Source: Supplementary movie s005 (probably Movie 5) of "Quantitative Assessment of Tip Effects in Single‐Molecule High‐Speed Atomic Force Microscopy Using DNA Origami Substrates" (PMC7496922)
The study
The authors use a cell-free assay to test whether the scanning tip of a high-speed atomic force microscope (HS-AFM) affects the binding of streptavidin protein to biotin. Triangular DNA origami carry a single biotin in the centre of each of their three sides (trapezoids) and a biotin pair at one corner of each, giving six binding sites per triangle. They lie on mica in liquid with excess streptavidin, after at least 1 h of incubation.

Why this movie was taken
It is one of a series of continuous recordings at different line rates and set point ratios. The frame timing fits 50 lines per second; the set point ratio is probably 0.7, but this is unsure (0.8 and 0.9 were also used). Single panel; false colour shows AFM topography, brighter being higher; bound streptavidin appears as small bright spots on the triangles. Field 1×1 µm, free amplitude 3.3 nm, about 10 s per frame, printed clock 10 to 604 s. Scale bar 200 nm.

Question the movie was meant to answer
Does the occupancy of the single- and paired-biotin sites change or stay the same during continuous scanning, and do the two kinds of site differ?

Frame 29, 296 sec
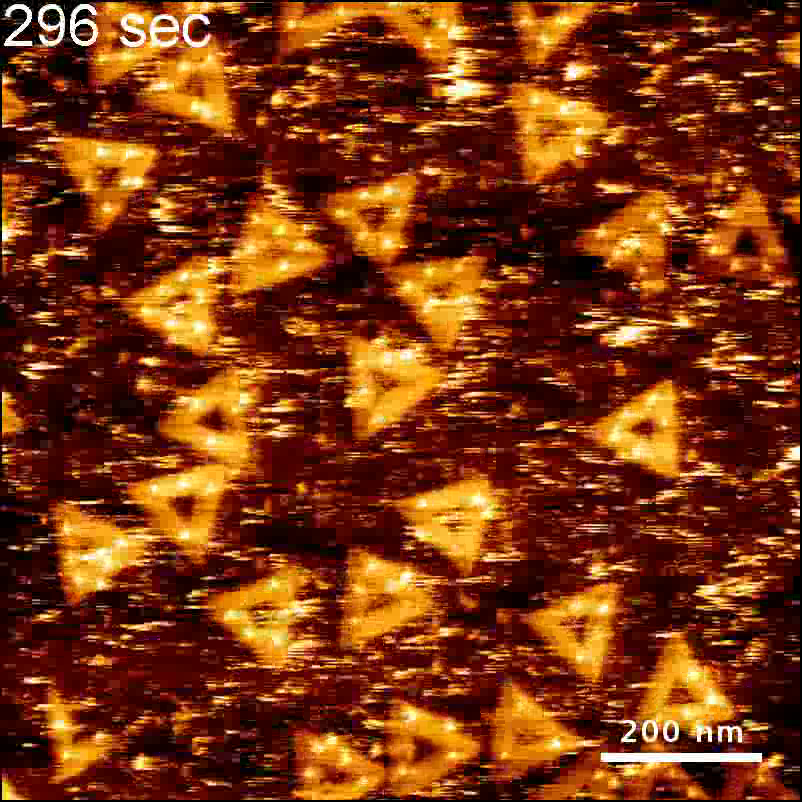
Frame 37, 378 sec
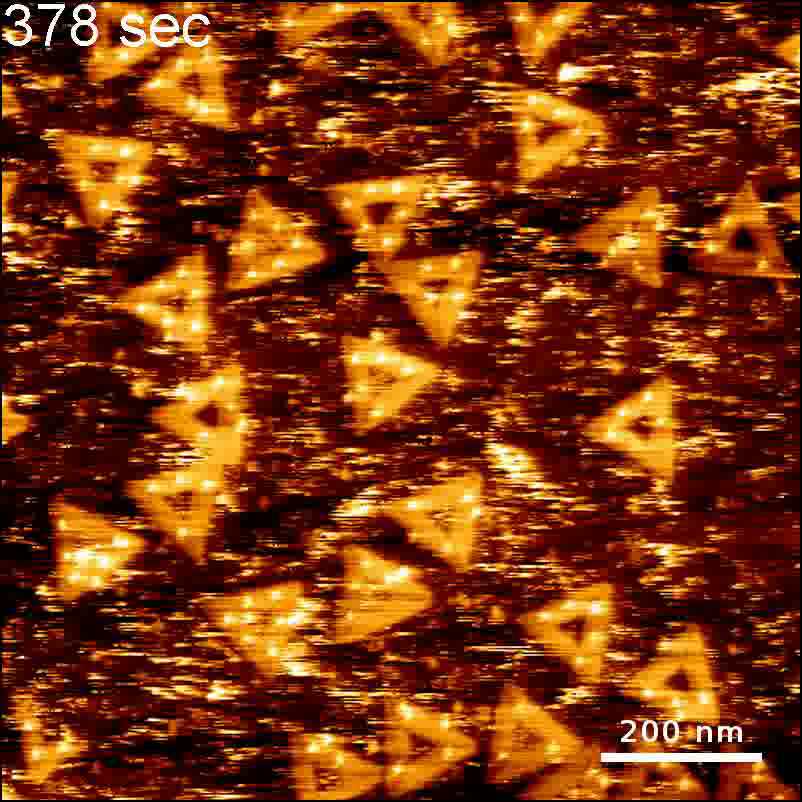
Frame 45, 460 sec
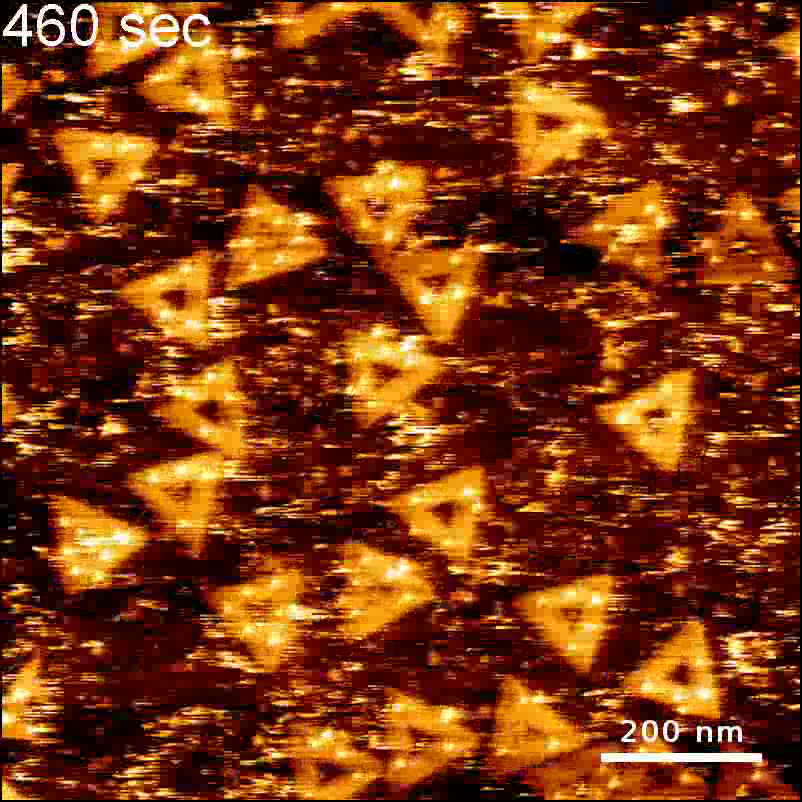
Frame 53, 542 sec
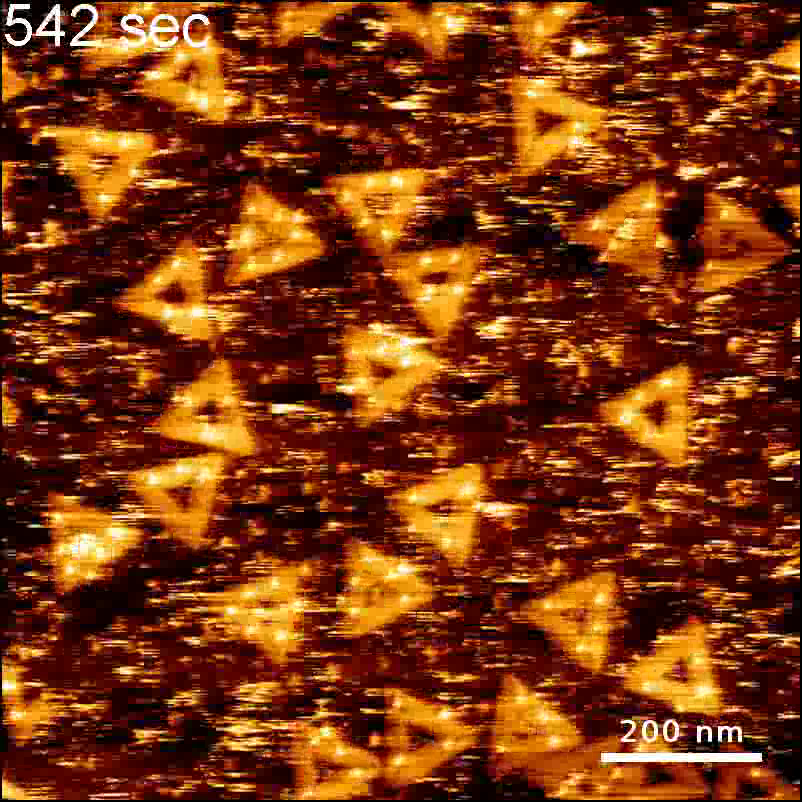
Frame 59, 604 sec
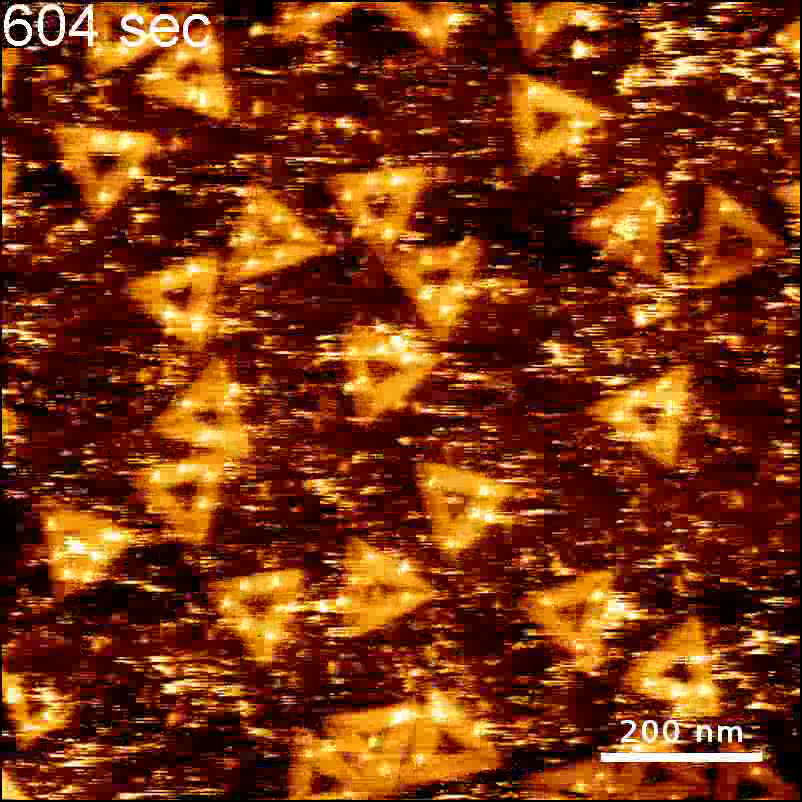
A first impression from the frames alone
A DNA origami triangle collapses to a tall clump for one scan, then reopens flat in a new orientation. Seen: an ordinary flat triangle at 552 s is a compact, very high clump at 563 s, and is flat again afterwards (visible at 583 and 604 s), turned by about 30° (apex now pointing down) and still carrying spots. Inference: the DNA sheet was peeled from the mica and folded or stood up, then re-adsorbed without losing its fold or all of its streptavidin. If it re-landed on its other face, the handedness of its corner-pair pattern should be mirrored. That would be a face flip of an origami under a scanning tip. The sheets here show that fold and cargo can survive the event, but they do not settle handedness.

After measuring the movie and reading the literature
A DNA origami triangle turns over mid-scan
While a microscope tip scanned it, one flat DNA triangle became a tall clump for one ten-second scan and then lay flat again with its pattern of protein marks in mirror image, as if it had turned over.

Rothemund triangles on mica carry a chiral layout of biotins: three pair sites and three single sites wind one way from one face and the other way from the other. The streptavidin pattern therefore tells which face is up, a use the paper does not make.

This is one event. The triangle right of centre is flat through 552 s, a compact, near-saturated clump at 563 s, and flat with an open hole in the four remaining frames. Its brightest pixels rise from 3 % to 27 % for that scan only. It returns turned by about 33 degrees (modulo 120) and about 25 nm to the right.

The reader left handedness open. The 17 reference triangles form two stable mirror classes, 11 and 6. The target was negative in 14 of 14 windows before the event and positive in 4 of 4 frames after it. None of 68 control frames had the wrong sign, and a free-pose match without symmetry averaging agrees. Another origami turned in plane in the same movie and kept its sign. No reversal occurred in 66 tracks from three other movies.

Some measurements fit less well. After the event two pair sites match the opposite form within 5 px, but the third is weak and displaced, and one single site that was empty has a bright spot. So the protein pattern was not carried over unchanged, and rebinding from solution is possible.

The simplest reading is that this triangle folded or lifted and re-landed on its other face. Exchange with a neighbour does not avoid a flip: all three triangles near the disturbed lower edge had the target's original handedness. A stray origami from outside the field remains possible, though unbound origami was washed out. Cause is untested. Two triangles well below were displaced in the same scan, which suggests the tip, but no raw trace and retrace lines are available.

The paper reports only streptavidin yields. Its Figure 3 and S4 curves for this recording do not register the event, and Figure 4 and S2 show the field afterwards without comment; they also identify the set point ratio as 0.8. The nearest paper opened, PMC12643347, counts mirror-image landing forms on mica but follows no object turning over. What is left as new is a single origami followed through a change of face.

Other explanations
1. Exchange with a displaced neighbour (~6 %). For: neighbours moved in the same scan. Against: all 3 of 3 bottom triangles had the target's own negative handedness before (-0.79, -0.63, and lower-left -0.63 to -0.71, with one weak -0.19 group), so an exchange still needs a flip; the bottom pile is already there in frame 55 alongside the clump, and appears by eye to hold three triangles before and after.
2. Stray triangle from solution, the tip or outside the field (~10 %). For: could bring either handedness. Against: unbound origami was washed out; the clump lies at the old site; local number unchanged. Not excluded.
3. In-plane rotation plus changed streptavidin occupancy (~3 %). For: occupancy did change at one single site. Against: free-pose match prefers the opposite form; 0 of 68 control errors; a rotating origami kept its sign.
4. Protein aggregate on a triangle that stays flat (<2 %). Against: outline mostly gone in 55, pose and handedness differ after.
5. Splice, drift or display artefact (<1 %). Against: frame differences ordinary, most neighbours unmoved.

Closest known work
Nearest: PMC12643347 (opened, main text read in two parts; its SI not read). Chiral double-L origami lie on mica as mirror-image S or Z forms, ratio set by Mg, read by AFM. Same: handedness tells which face is up, and both faces occur. Differs: populations; changes in ratio are put down to settling and desorption, and no single object is followed as it turns over. What is left as new: one origami followed through a handedness reversal, with a compact intermediate.
PMC12058615 (opened by keyword): HS-AFM of the same triangles in lattices, spontaneous desorption and replacement, tip disturbance; no passage on flipping.
PMC11475364, PMC12257290, opened by keyword: streptavidin on origami; no hits for flip or face terms.
PMC9268156, PMC4560778, PMC8399889: abstract openings only; no flip mentioned.

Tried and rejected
First template mixed both mirror forms; rebuilt after two stable classes appeared. A batch run returned nothing, rerun. Handedness inside the bottom pile after the event is unreliable (outline fits 0.44-0.65): a weak +0.75 for one member is not claimed as a second flip, and -0.14 to -0.56 for the right-hand one is not claimed as unchanged. The right-edge triangle was tested as a second candidate flip and rejected: it turned in plane with sign kept. Volume conservation untestable (saturated colour). Peak lists in a check contain off-triangle noise; only strong on-triangle peaks used. One reference triangle near the top edge drifts towards 0 late in the movie with the 4-frame score, though it makes no sign error with the refined score. Literature searches cover only open-access titles and abstracts.

